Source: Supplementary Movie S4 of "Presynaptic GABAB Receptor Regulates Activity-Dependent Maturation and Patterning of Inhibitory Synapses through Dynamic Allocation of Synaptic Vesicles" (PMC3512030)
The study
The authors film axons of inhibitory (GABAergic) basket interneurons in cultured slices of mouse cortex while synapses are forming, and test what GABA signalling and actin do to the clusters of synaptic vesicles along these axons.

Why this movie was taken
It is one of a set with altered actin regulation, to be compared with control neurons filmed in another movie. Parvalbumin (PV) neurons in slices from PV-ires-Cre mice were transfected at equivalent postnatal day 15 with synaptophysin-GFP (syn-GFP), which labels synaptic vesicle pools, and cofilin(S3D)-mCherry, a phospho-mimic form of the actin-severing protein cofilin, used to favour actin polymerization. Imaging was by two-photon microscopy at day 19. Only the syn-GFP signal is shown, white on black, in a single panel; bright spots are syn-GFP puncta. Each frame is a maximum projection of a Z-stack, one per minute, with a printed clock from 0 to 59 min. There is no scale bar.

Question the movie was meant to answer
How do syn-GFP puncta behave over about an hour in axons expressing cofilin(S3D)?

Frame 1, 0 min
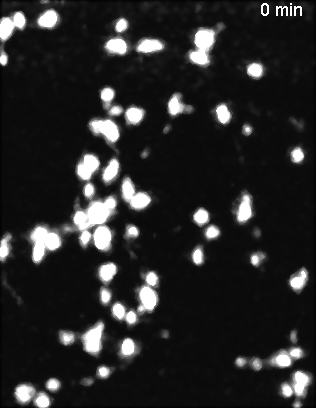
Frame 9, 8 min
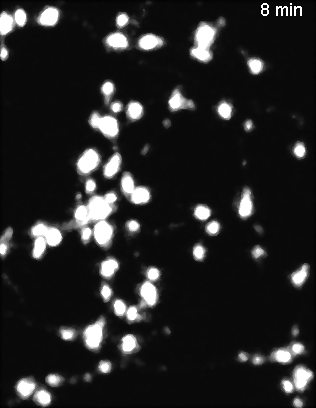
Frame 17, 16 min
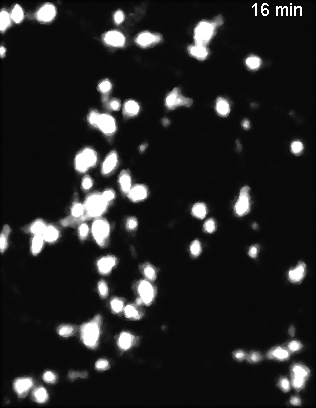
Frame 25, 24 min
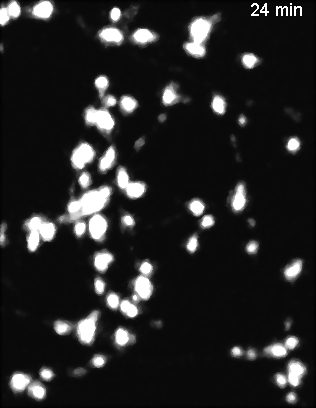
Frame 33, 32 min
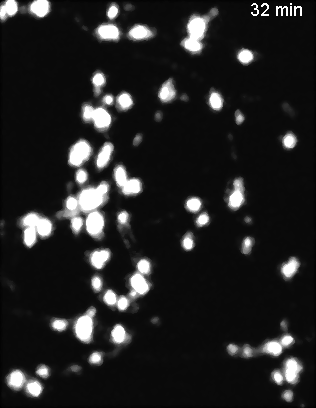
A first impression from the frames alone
A bouton edge fills for about 25 minutes, then loses the whole lobe within one minute. The syn-GFP lobe grows steadily from about 4 min until it is nearly as bright as the core, and is gone at 30 min while the core and neighbouring boutons stay. Slow capture with all-at-once loss suggests that rim vesicles form a cohesive unit that detaches as a packet, rather than leaking one by one. A threshold size or a severed actin tether could trigger it, and that would be notable in an axon meant to have less cofilin severing. The mechanism is a guess: the lobe alone could have moved in depth, and no destination is visible.

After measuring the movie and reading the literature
Sudden bouton loss coincides with an imaging break
A bright lobe on one nerve terminal grows for half an hour and vanishes between two frames, but that moment is one of the movie's ten-frame boundaries, where sister movies show an excess of abrupt losses, so an imaging effect is more likely than vesicles detaching as one packet, although this is not proven.

The lobe is real in the pixels. Beside the bottom pool of the curved chain, syn-GFP climbs from 76 to 240 grey levels over frames 1-30, stands at 62 at frame 31, then climbs to about 160 by the end. The core and its neighbours remain. This is the largest one-step loss in the field, and nothing nearby visibly gains the signal, although saturation could hide an arrival.

The decisive test, the original Z-stacks with their timestamps, cannot be run. What can be checked is the timing, and it is suspicious. Frame 31 opens a ten-frame block, and the field shifts there by 0.87 px against a usual 0.19. In S3 the largest field jumps are at frames 11, 31 and 51, and one punctum brightens slowly and collapses at all three, but at neither boundary that lacked a jump. Across S3, 19 of 54 losses fall on boundaries (5.5 expected); in S6, 8 of 10 (1.0 expected). The likely cause, inferred, is axial drift bringing edge material into the projection, followed by repositioning. I give this about 60%.

Several measurements speak against it. S4 has only two losses by the same detector, one at a boundary, which is not significant (p 0.19). Its other boundaries leave the lobe untouched and no other object there follows the sawtooth. The remaining field changes normally at frame 31. S2 and S5 show no boundary excess, and 26 rise-then-collapse events in S3, S4 and S5 lie away from boundaries, so real vesicle pools may also brighten and vanish. The claim therefore covers this one lobe, with S3 and S6 as support, and not the whole set.

The chief rival, about 30%, is ordinary movement of a vesicle pool. The paper reports syn-GFP moving as discrete packets that recur at the same sites, and hippocampal terminals shed and merge such packets. GABAergic boutons in slices also come and go. Microglial nibbling is possible but untested. Fig 7B shows this same field mirror-reversed, but the crop ends above the lobe, so the paper neither shows nor discusses it.

A cohesive unit freed by a size threshold or a cut actin tether is untested: there is one event and no actin signal. If the loss proved real, the new part would be small: a lobe filling slowly, leaving whole, and refilling beside a stable core.

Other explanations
1) Ordinary mobile vesicle pool or nascent adjoining bouton that fills and leaves, perhaps during a pause at the boundary: about 30%. For: local loss, flat neighbours, renewed filling at the same place, 26 rise-then-collapse events away from boundaries in S3, S4 and S5 together, and the paper's own recurrent puncta. Against: chance coincidence with a boundary is about 5/59; no destination seen. 2) A second process or branch shifting alone: about 6%; no fill channel, untestable. 3) Microglial nibbling: about 2%; no glial label; reported inclusions average about 250 nm, against a lobe of about 1 um (scale estimated by eye from Fig 7B). 4) Cohesive packet released by size threshold or severed actin tether: about 2%; one event, no actin or tether readout, and no count of thresholds. Not sufficient alone: bleaching (neighbours stable), in-plane drift (registered), whole-field focus loss (others normal), duplicated frames (no near-zero difference).

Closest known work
Nearest: PMC3512030 (source; opened in part): packets of syn-GFP appear and vanish at recurring sites in these axons. What would remain new, if the event is real, is only the slow fill and whole loss of one lobe beside a stable core, followed by refilling. PMC2908741 (opened, passages): synaptophysin packets shed from and merge with terminals and reach beyond 30 um, in hippocampal neurons, with direct tracking. PMC3693093 (opened, passages): GABAergic boutons in slice culture appear, disappear, reappear, merge and split; volumes fluctuate; GFP fill and a coarser interval. PMC5964317 (opened, passages): microglia take part of presynaptic boutons within minutes. PMC7578807 (abstract only): actin-dependent bouts of vesicle transport. PMC7318612 (abstract only): z-motion artefacts when imaging synapses, in awake mice.

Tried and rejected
Whole-field drift, bleaching and focus loss as sole cause. Search for a destination: none, limited by saturation. Pixel-wise drift-reset correlation: failed its positive control, not used. First event detector was confounded by shifts, replaced by one tolerating 4 px and then by one that also excludes registration padding and scores a preceding rise. That last step removed the apparent S2 boundary event and the S5 edge losses, so they are no longer counted. My earlier 70% was lowered to about 60% because of the off-boundary events.

